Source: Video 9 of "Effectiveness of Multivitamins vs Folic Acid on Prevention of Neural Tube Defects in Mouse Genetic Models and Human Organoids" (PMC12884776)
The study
The authors grow neural tube-like organoids (a neuroectoderm wall around a single lumen, with the apical surface facing the lumen) from human iPS cells, and compare how folic acid alone, multivitamins/minerals or inositol affect cell behaviour, in wildtype and mutant organoids.

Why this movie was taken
It is one of a set of live recordings comparing cell division between genotypes and media. This organoid carries a CRISPR deletion of the histone acetyltransferase domain of GCN5 (label "GCN5 KO_FA") and is grown with added folic acid alone. Green is H2B-EGFP, a tagged histone that marks chromatin, so nuclei and condensed chromosomes are visible. Spinning disc confocal, imaged between days 5 and 6 of induction; one frame every 3 min for 3 h, clock printed as h:min:s. About 5 slices 2.5 µm apart were taken per time point; whether a frame is one slice or a projection is not stated. Single panel. Scale bar 15 µm.

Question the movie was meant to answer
How many cells divide in this organoid during the recording, where in the tissue do they divide, and how long do the stages of mitosis last?

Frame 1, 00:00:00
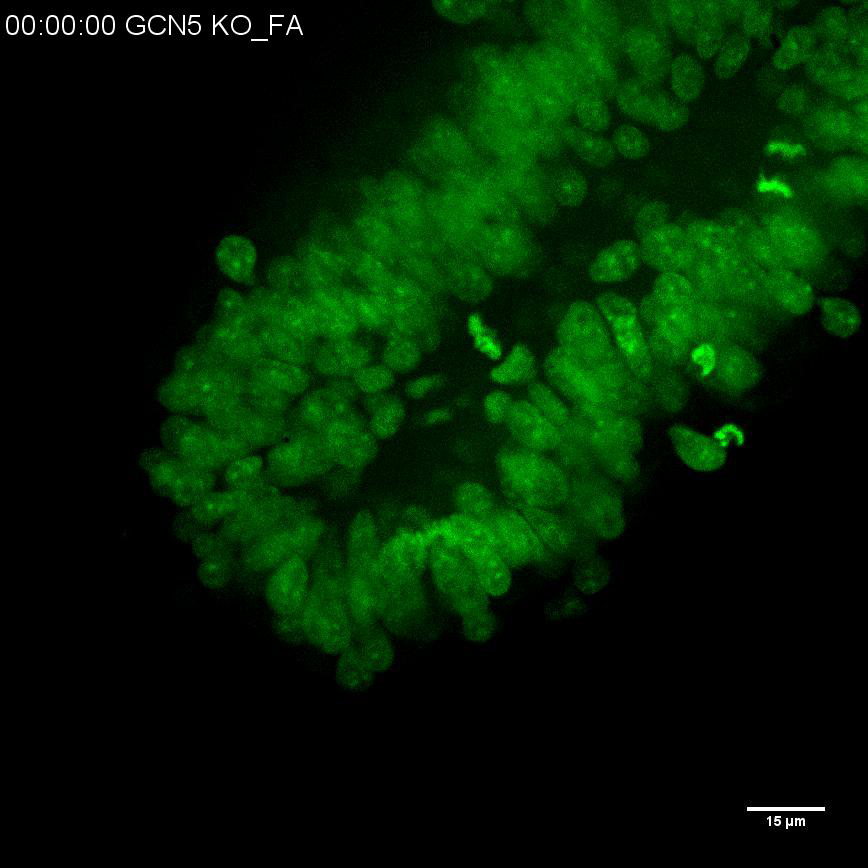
The organoid's wall is a pseudostratified neuroepithelium: elongated progenitors crowd their nuclei at different depths between the outer, basal side and the apical surface lining the lumen. In such epithelia, nuclei typically replicate DNA basally, move to the apical surface, divide there and return (interkinetic nuclear migration). GCN5 normally acetylates histones, notably H3K9, to support transcription; here its catalytic domain is deleted, and the recording asks how often, where and how fast these cells divide with folic acid alone. H2B-EGFP reports chromatin position and compaction, so mitotic stages can be timed to about 3 min.

The tissue is already proliferating. Most nuclei are in interphase, with diffuse chromatin, but one cell at the lumen has a compact bar, probably a metaphase plate seen edge-on. Farther along the lumen, a cell is in anaphase, its two parallel chromatin sets about 7 µm apart. A fainter pair at the lumen is probably another late division, partly out of focus. These candidates all lie apically, as expected, though their starting times were missed.

Two very bright, smooth or curved chromatin masses sit on the basal side instead. They are more likely pyknotic, dying nuclei than mitoses; whether they progress through division will decide.

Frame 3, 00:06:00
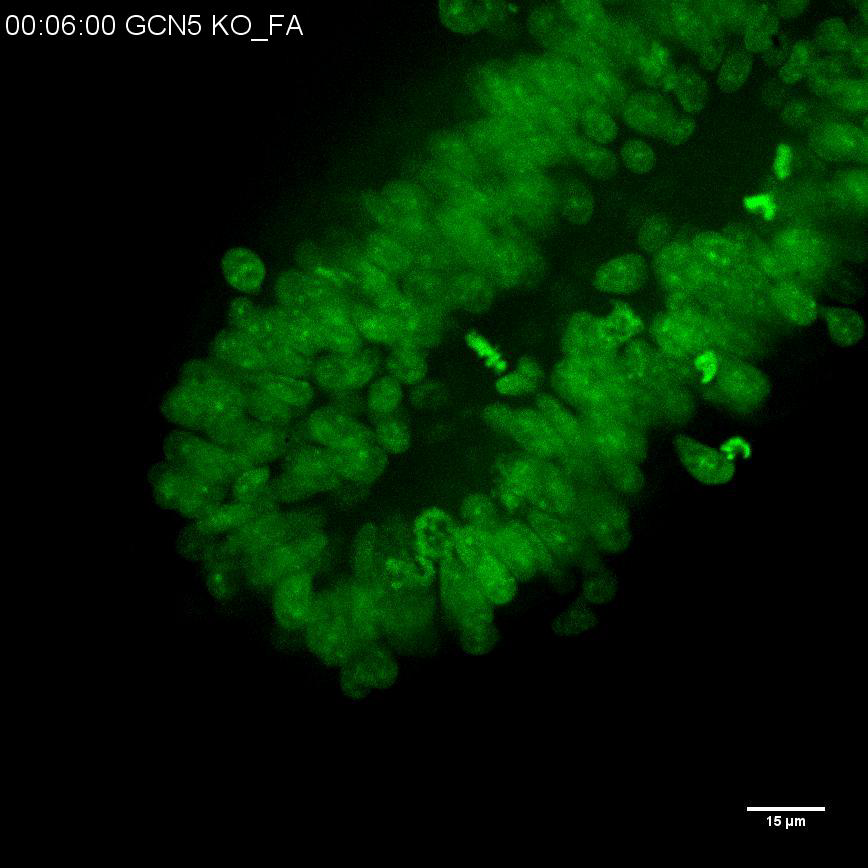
Mitosis advances on schedule at the lumen, and more progenitors are now entering it. In the anaphase cell, spindle forces have pulled the sister chromatin sets from about 7-8 to 10-11 µm apart by 3 min. By 6 min they have stopped separating and become compact and tilted, suggesting telophase. The metaphase candidate straightens into a tight plate but does not split, so it has probably just finished aligning chromosomes; the spindle checkpoint may still be holding it.

On the wall beside that plate, an elongated nucleus with coarse, clumped chromatin becomes an irregular, open cluster nearer the lumen within 3 min. This probably marks nuclear envelope breakdown and entry into prometaphase. At the organoid's tip, a second cell resolves into a chromatin ring with a clear centre, probably a prometaphase rosette around the forming spindle; the threads beside it may be another cell.

The faint pair fades, through decondensation or loss of focus. The bright basal bodies barely change, supporting pyknosis.

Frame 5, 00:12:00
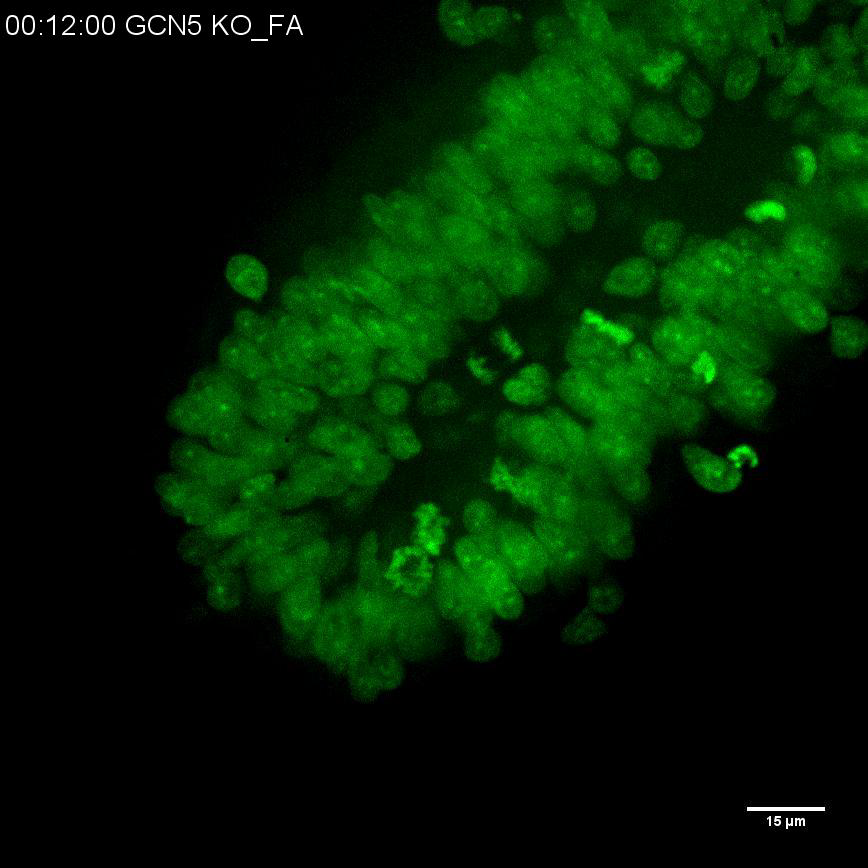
The spindle checkpoint has been satisfied in the first metaphase cell: its chromosomes still form one plate at 9 min but two sets about 7 µm apart by 12 min. Cohesin cleavage probably triggered this split. Metaphase lasted at least 9 min, its start unseen. The sets separate roughly along the lumen, a planar division that usually keeps both daughters in the epithelium.

The neighbouring prometaphase cell aligns quickly, from open cluster to tight plate by 9 min, and holds it at 12, so congression took about 6 min or less. Its plate also predicts a planar division.

At the tip, the rosette becomes a dense, irregular band, while the nearby threads resolve into a second chromatin ring, confirming two mitotic cells. Condensing chromatin at the lumen on each side wall suggests two further entries into prometaphase.

The earlier anaphase pair, now thick, smooth crescents about 12 µm apart, is in telophase. The basal bodies remain unchanged, favouring pyknosis.

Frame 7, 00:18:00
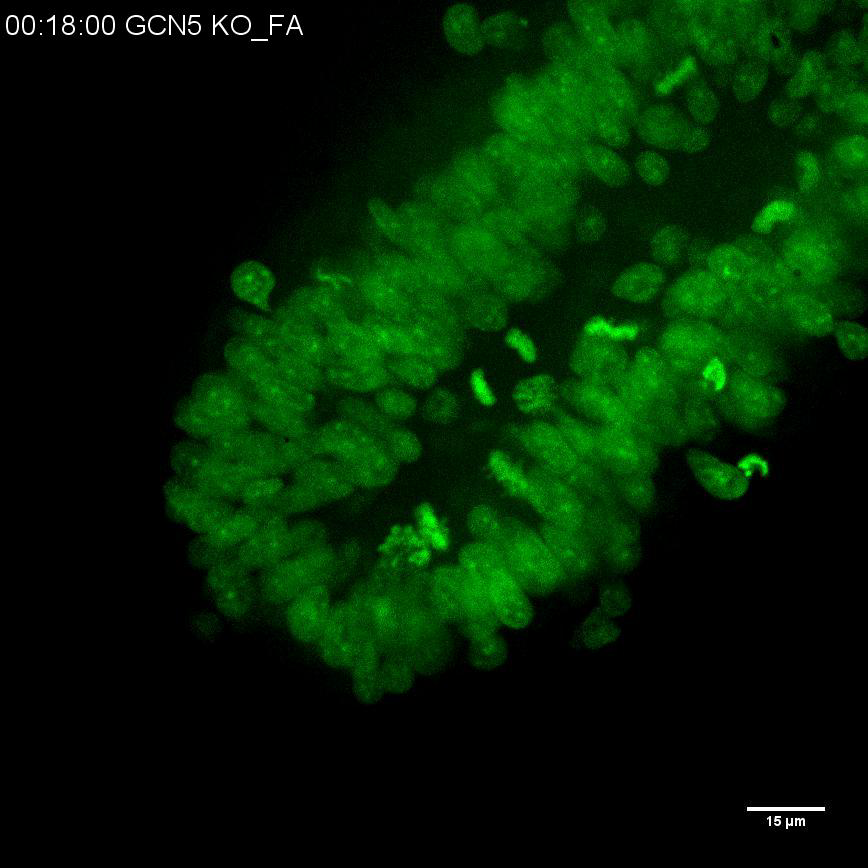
The apical progenitors are dividing out of step, so this short interval spans several mitotic stages. The cell that split by 12 min has finished most of its anaphase movement: its sister sets reach about 11-12 µm apart by 15 min, then stop and thicken by 18, suggesting telophase. The older telophase pair dims and swells unevenly, consistent with decondensation, though focus may contribute.

The neighbouring metaphase cell has held one plate since 9 min, so its checkpoint may still be active. Its plate has turned about 15-20° and now sits obliquely to the lumen, weakening my planar prediction.

Both suspected side-wall entries are confirmed: one forms a tight plate, the other a ragged, nearly aligned one. At the tip, one cell passes from band to open ring to bar, probably as its spindle rotates; its neighbour remains in prometaphase. Another lumenal nucleus resolves into threads, entering prophase.

The basal bodies still do not progress, further supporting pyknosis.

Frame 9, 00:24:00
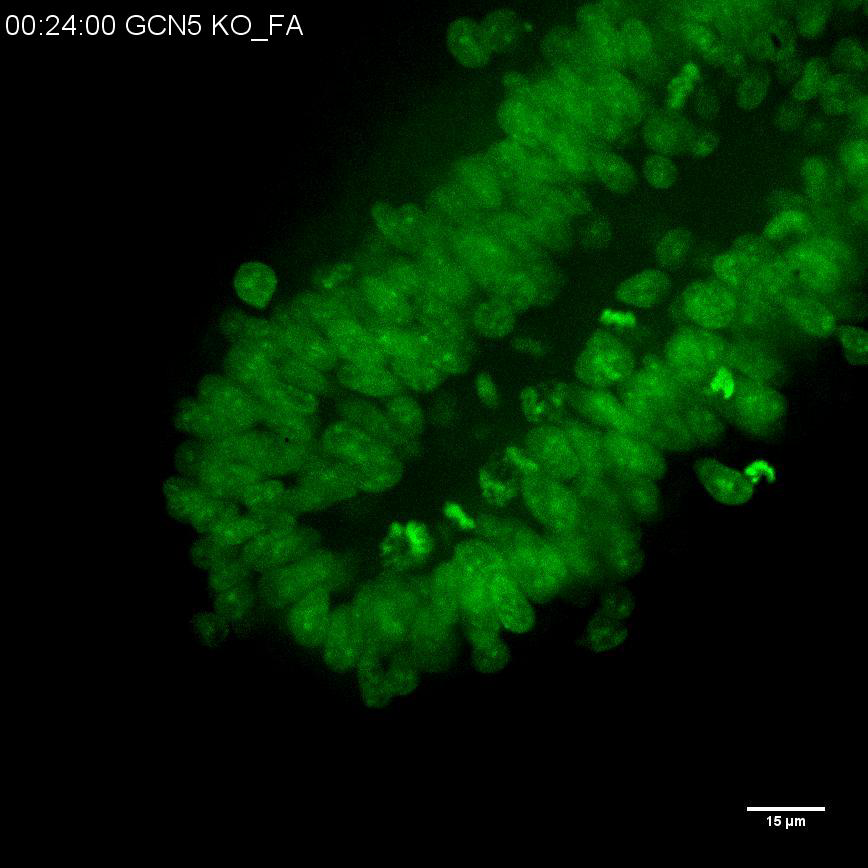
Two more progenitors appear to pass the spindle checkpoint between 21 and 24 min. In the metaphase cell with the oblique plate, the chromatin forms one thick plate at 21 min but a thinner, shorter bar nearer the lumen by 24. Its sister is probably the bright streak about 9 µm basal to it, overlapping an interphase nucleus. If so, metaphase lasted about 12-18 min and division is oblique to the lumen, not planar as I first predicted. At the tip, the bar broadens by 21 min and becomes two sets about 9 µm apart by 24, consistent with anaphase, though one overlaps its prometaphase neighbour.

The prophase nucleus opens into coarse, scattered clumps, suggesting nuclear envelope breakdown. The nearly aligned side-wall cell becomes a ragged rosette, then a gapped ring, probably from spindle rotation; early anaphase remains possible. The opposite wall's plate stays unsplit.

The central telophase pair fades without swelling, suggesting focus loss more than decondensation. The basal bodies still do not divide.

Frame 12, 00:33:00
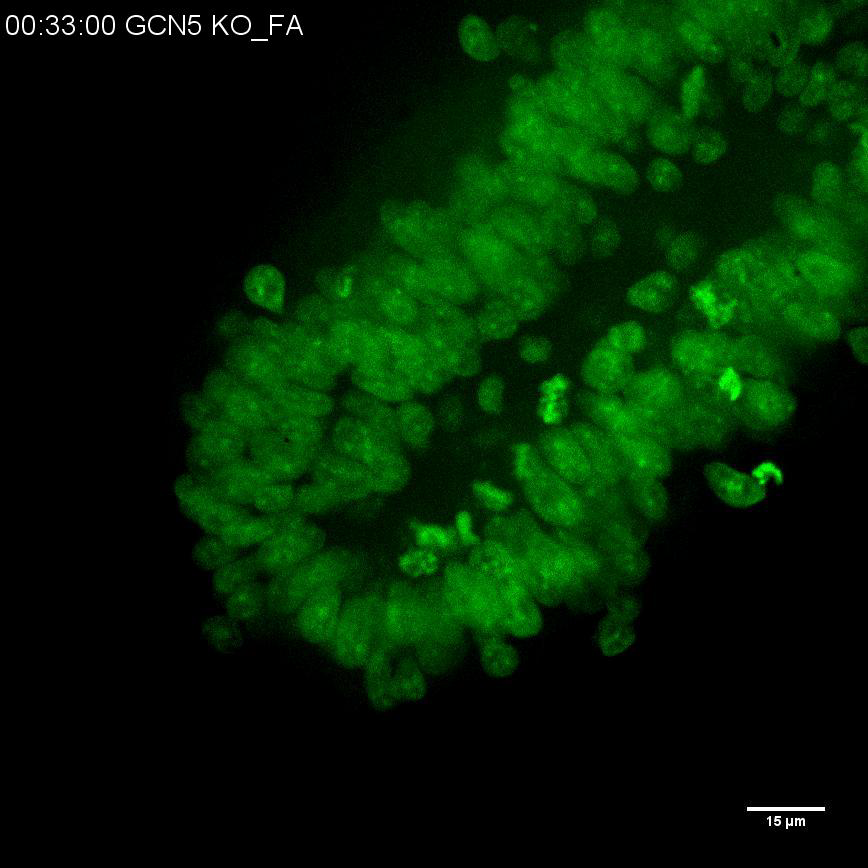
Division continues along the lumen, with one progenitor entering mitosis as others finish. The gapped ring and adjacent bar on the side wall resolve by 27 min into two parallel sets about 11 µm apart along the lumen, so the ring was early anaphase rather than a rotating rosette. By 33 min the sets are duller and about 9 µm apart, suggesting planar division and telophase.

In the oblique division, the lumenal set turns steeply by 30 min, then becomes a small, rounded, dim body, consistent with decondensation and probably nuclear envelope reassembly. Its proposed sister never resolves clearly, so the oblique axis remains uncertain.

The cell with scattered clumps gathers its chromosomes into a thick, ragged plate within 9 min, as spindle microtubules presumably congress them. Farther along, a diffuse nucleus becomes granular by 27 min and an irregular cluster by 30-33: prophase into prometaphase.

At the tip, overlapping chromatin separates into a bright band and a coarse ring, leaving sister identities ambiguous. The opposite wall's plate and the basal bodies remain unsplit.

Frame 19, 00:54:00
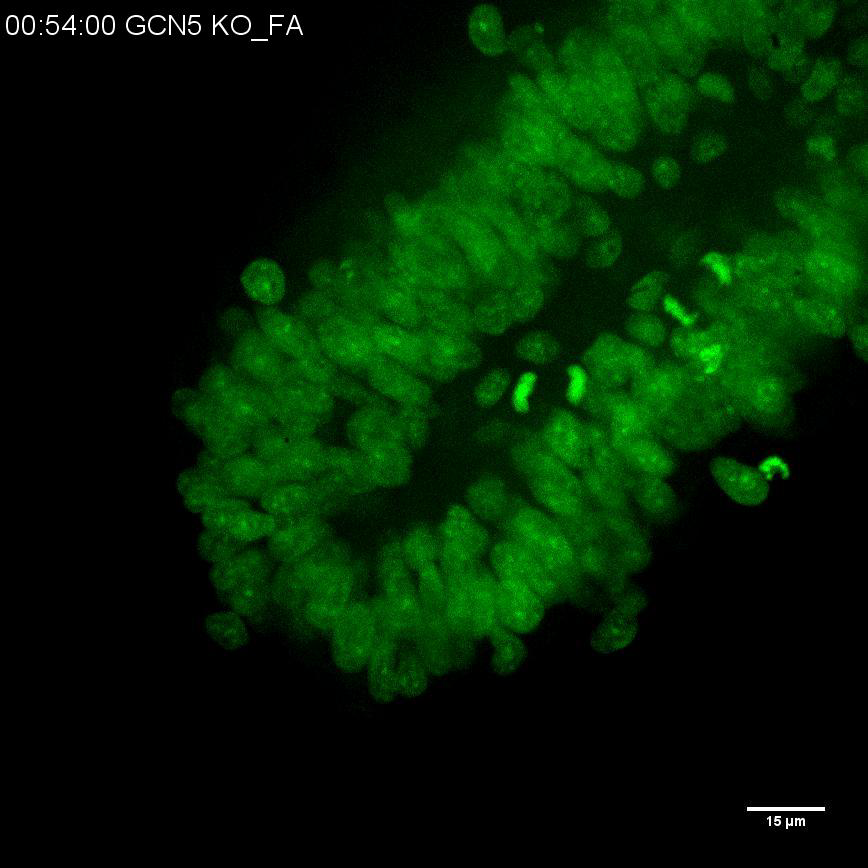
The two newest mitoses reach anaphase, both at the lumen. The ragged plate tightens by 36 min and holds to 42; by 45 it has opened into a hollow barrel whose two faces are about 7 µm apart, so early anaphase has begun. The sister sets are about 10 µm apart by 48 and stay so to 54, thick and compact, suggesting late anaphase. Nuclear envelope breakdown at about 24 min gives roughly 18-24 min to anaphase, including some 9-12 min of metaphase. In this plane its axis is oblique to the wall, though surface curvature could exaggerate that.

The second cell aligns from cluster to plate by 36-39 min and holds through 48. A hollow ring at 51, early anaphase like the barrel, resolves by 54 into bars about 11 µm apart along the lumen, a planar division.

The opposite wall's plate, intact at 33 min, breaks into two bodies by 36 that move apart by 39 and later round up; it probably divided after 18-21 min of metaphase. At the tip, condensed chromatin fades by 48 min, so those cells have exited mitosis or left focus.

One basal body shifts apically and looks more fragmented without dividing, favouring death.

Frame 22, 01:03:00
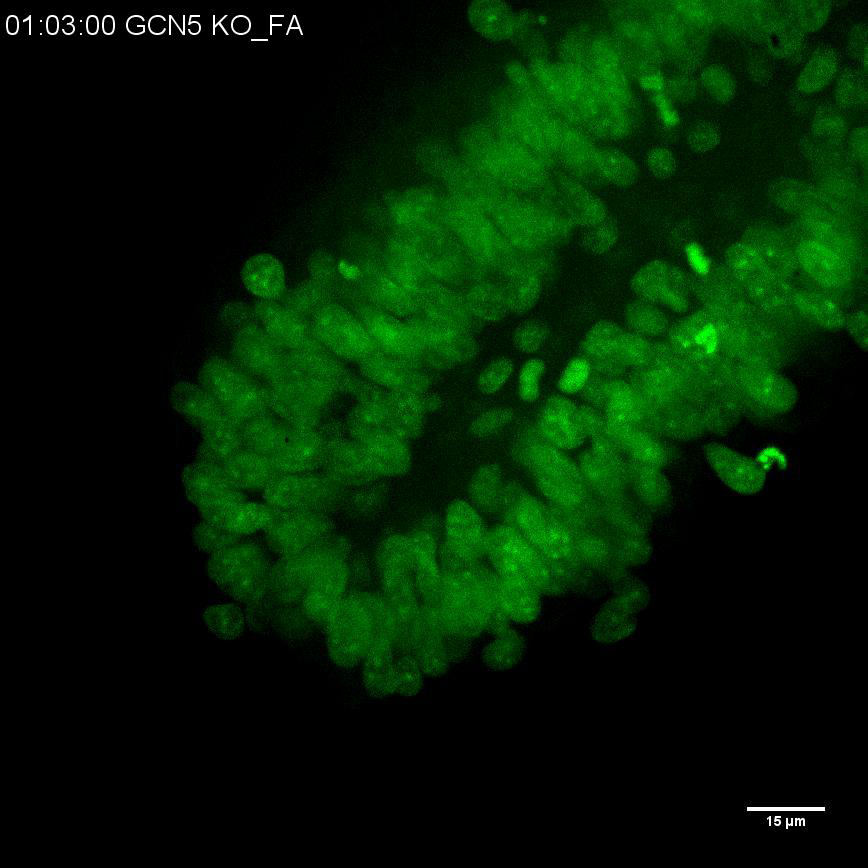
Mitotic exit now dominates at the lumen. In the central cell, the sister chromatin sets stop looking like tight bars by 57 min. By 63 they are broader, rounder and dimmer, and have drawn from about 10 to 9 µm apart. This fits telophase decondensation, with the nuclear envelopes probably reforming. They still outshine interphase neighbours 18 min after separation was first seen, so chromatin relaxation is slower than anaphase movement.

The planar division farther along also looks like telophase, but unevenly. One sister set broadens by 57, forms an open, curved shape by 60 and is dim by 63, while the other stays a bright bar. Sisters usually exit together, so a focus difference is likelier than true asynchrony.

On the opposite wall, a lumenal nucleus becomes granular by 57, condenses into clumps by 60 and forms an irregular bar about 11 µm long by 63, probably a plate still assembling.

The two basal bodies do not divide. A third bright body at the opposite basal edge, traceable since 3 min as a fainter, thread-like streak, is compact and bright from 57. Progressive condensation of an apoptotic fragment would explain this, though it may only have come into focus.

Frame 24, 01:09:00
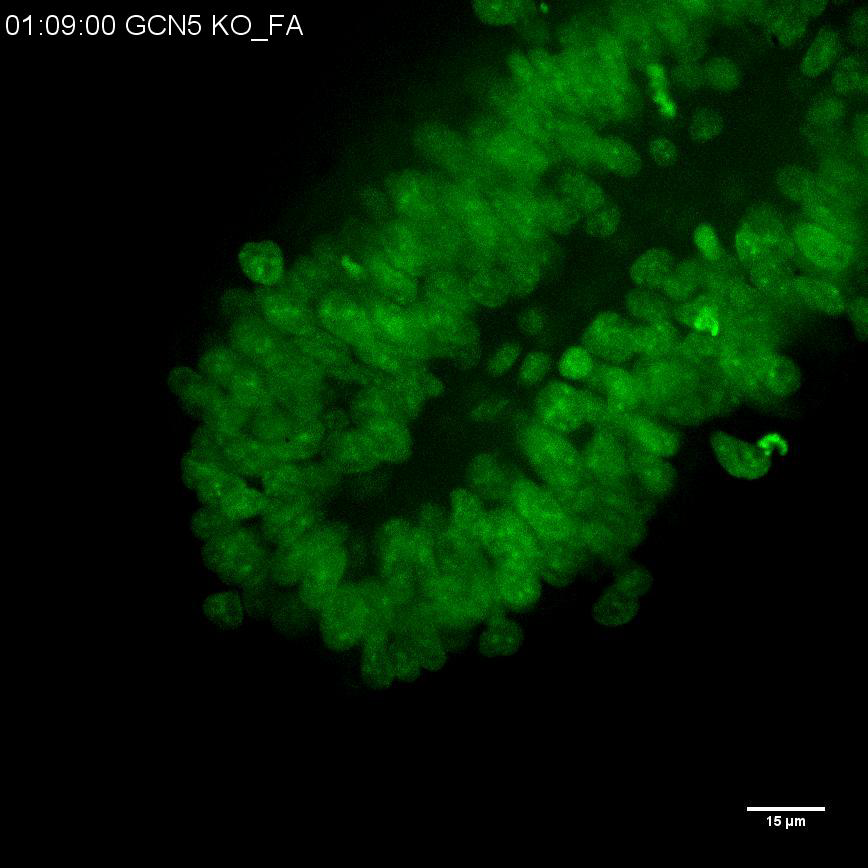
Mitotic exit continues along one wall while the opposite wall's progenitor finishes lining up its chromosomes. In that cell, the clump offset from one end at 63 min is drawn into line by 66, probably by spindle microtubules completing congression. The plate is still unsplit and slightly wavy at 69. Clumping was first seen at 60, so alignment took about 6 min, and the spindle checkpoint may still be active.

In the planar division, the sister set that lagged as a bright bar at 63 swells into a dimmer oval by 66 and stays so at 69. Both visible sets therefore decondense, about 15-18 min after anaphase began, making any true asynchrony only a few minutes.

The central sister sets become rounder and dimmer but stay about 8 µm apart, as expected once spindle forces end. One still outshines interphase nuclei 24 min after separation was first seen.

The pyknotic bodies do not divide. The small body at the opposite basal edge becomes thinner and dimmer, again without dividing. No new mitotic entry is clear.

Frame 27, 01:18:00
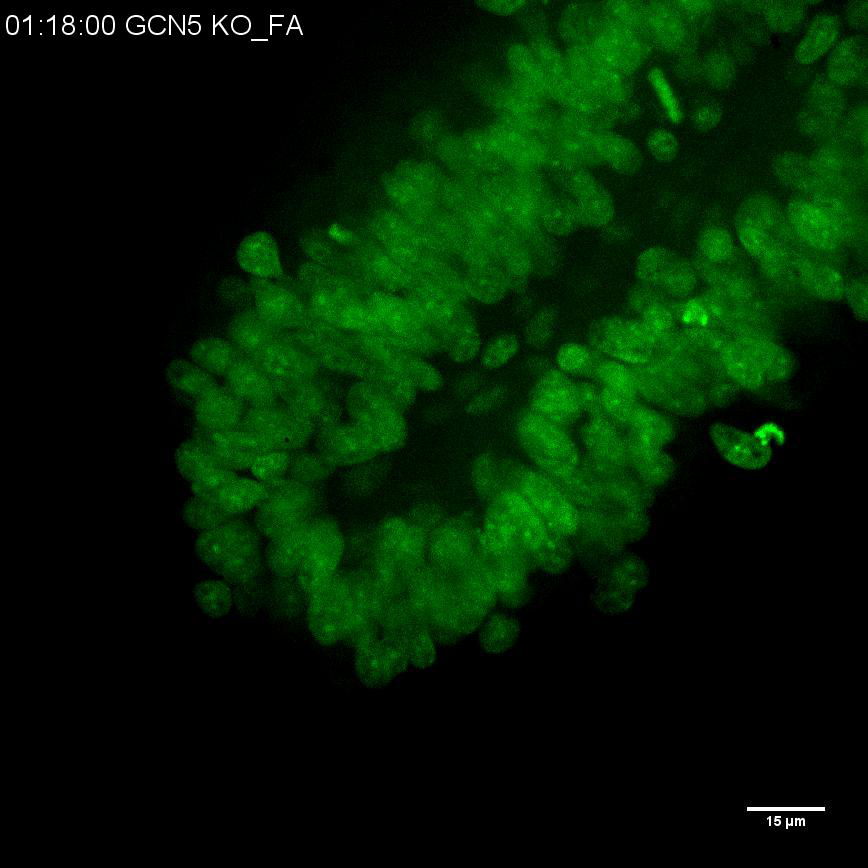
Mitosis narrows to one clear cell in metaphase, while earlier daughters return toward interphase. In the opposite wall's progenitor, the wavy plate straightens into a smooth bar about 11 µm long by 78 min, still unsplit. Its chromosomes have been roughly aligned for at least 12 min, within the range of earlier cells, so this is not evidence of a delay. The spindle checkpoint is probably still active. The plate stands across the wall, predicting a planar division.

In the planar division farther along, the brighter daughter rounds up and dims almost to interphase level by 78 min, about 27 min after anaphase began, consistent with re-entry into G1. The brighter central daughter dims too. Its probable sister is already faint at 72 min and almost gone by 75, too abruptly for decondensation alone, so it probably left the focal plane.

The small body at the opposite basal edge moves about 5 µm farther basally without splitting, which fits displaced apoptotic debris better than mitosis. The other pyknotic bodies also do not divide, and no new mitotic entry is clear.

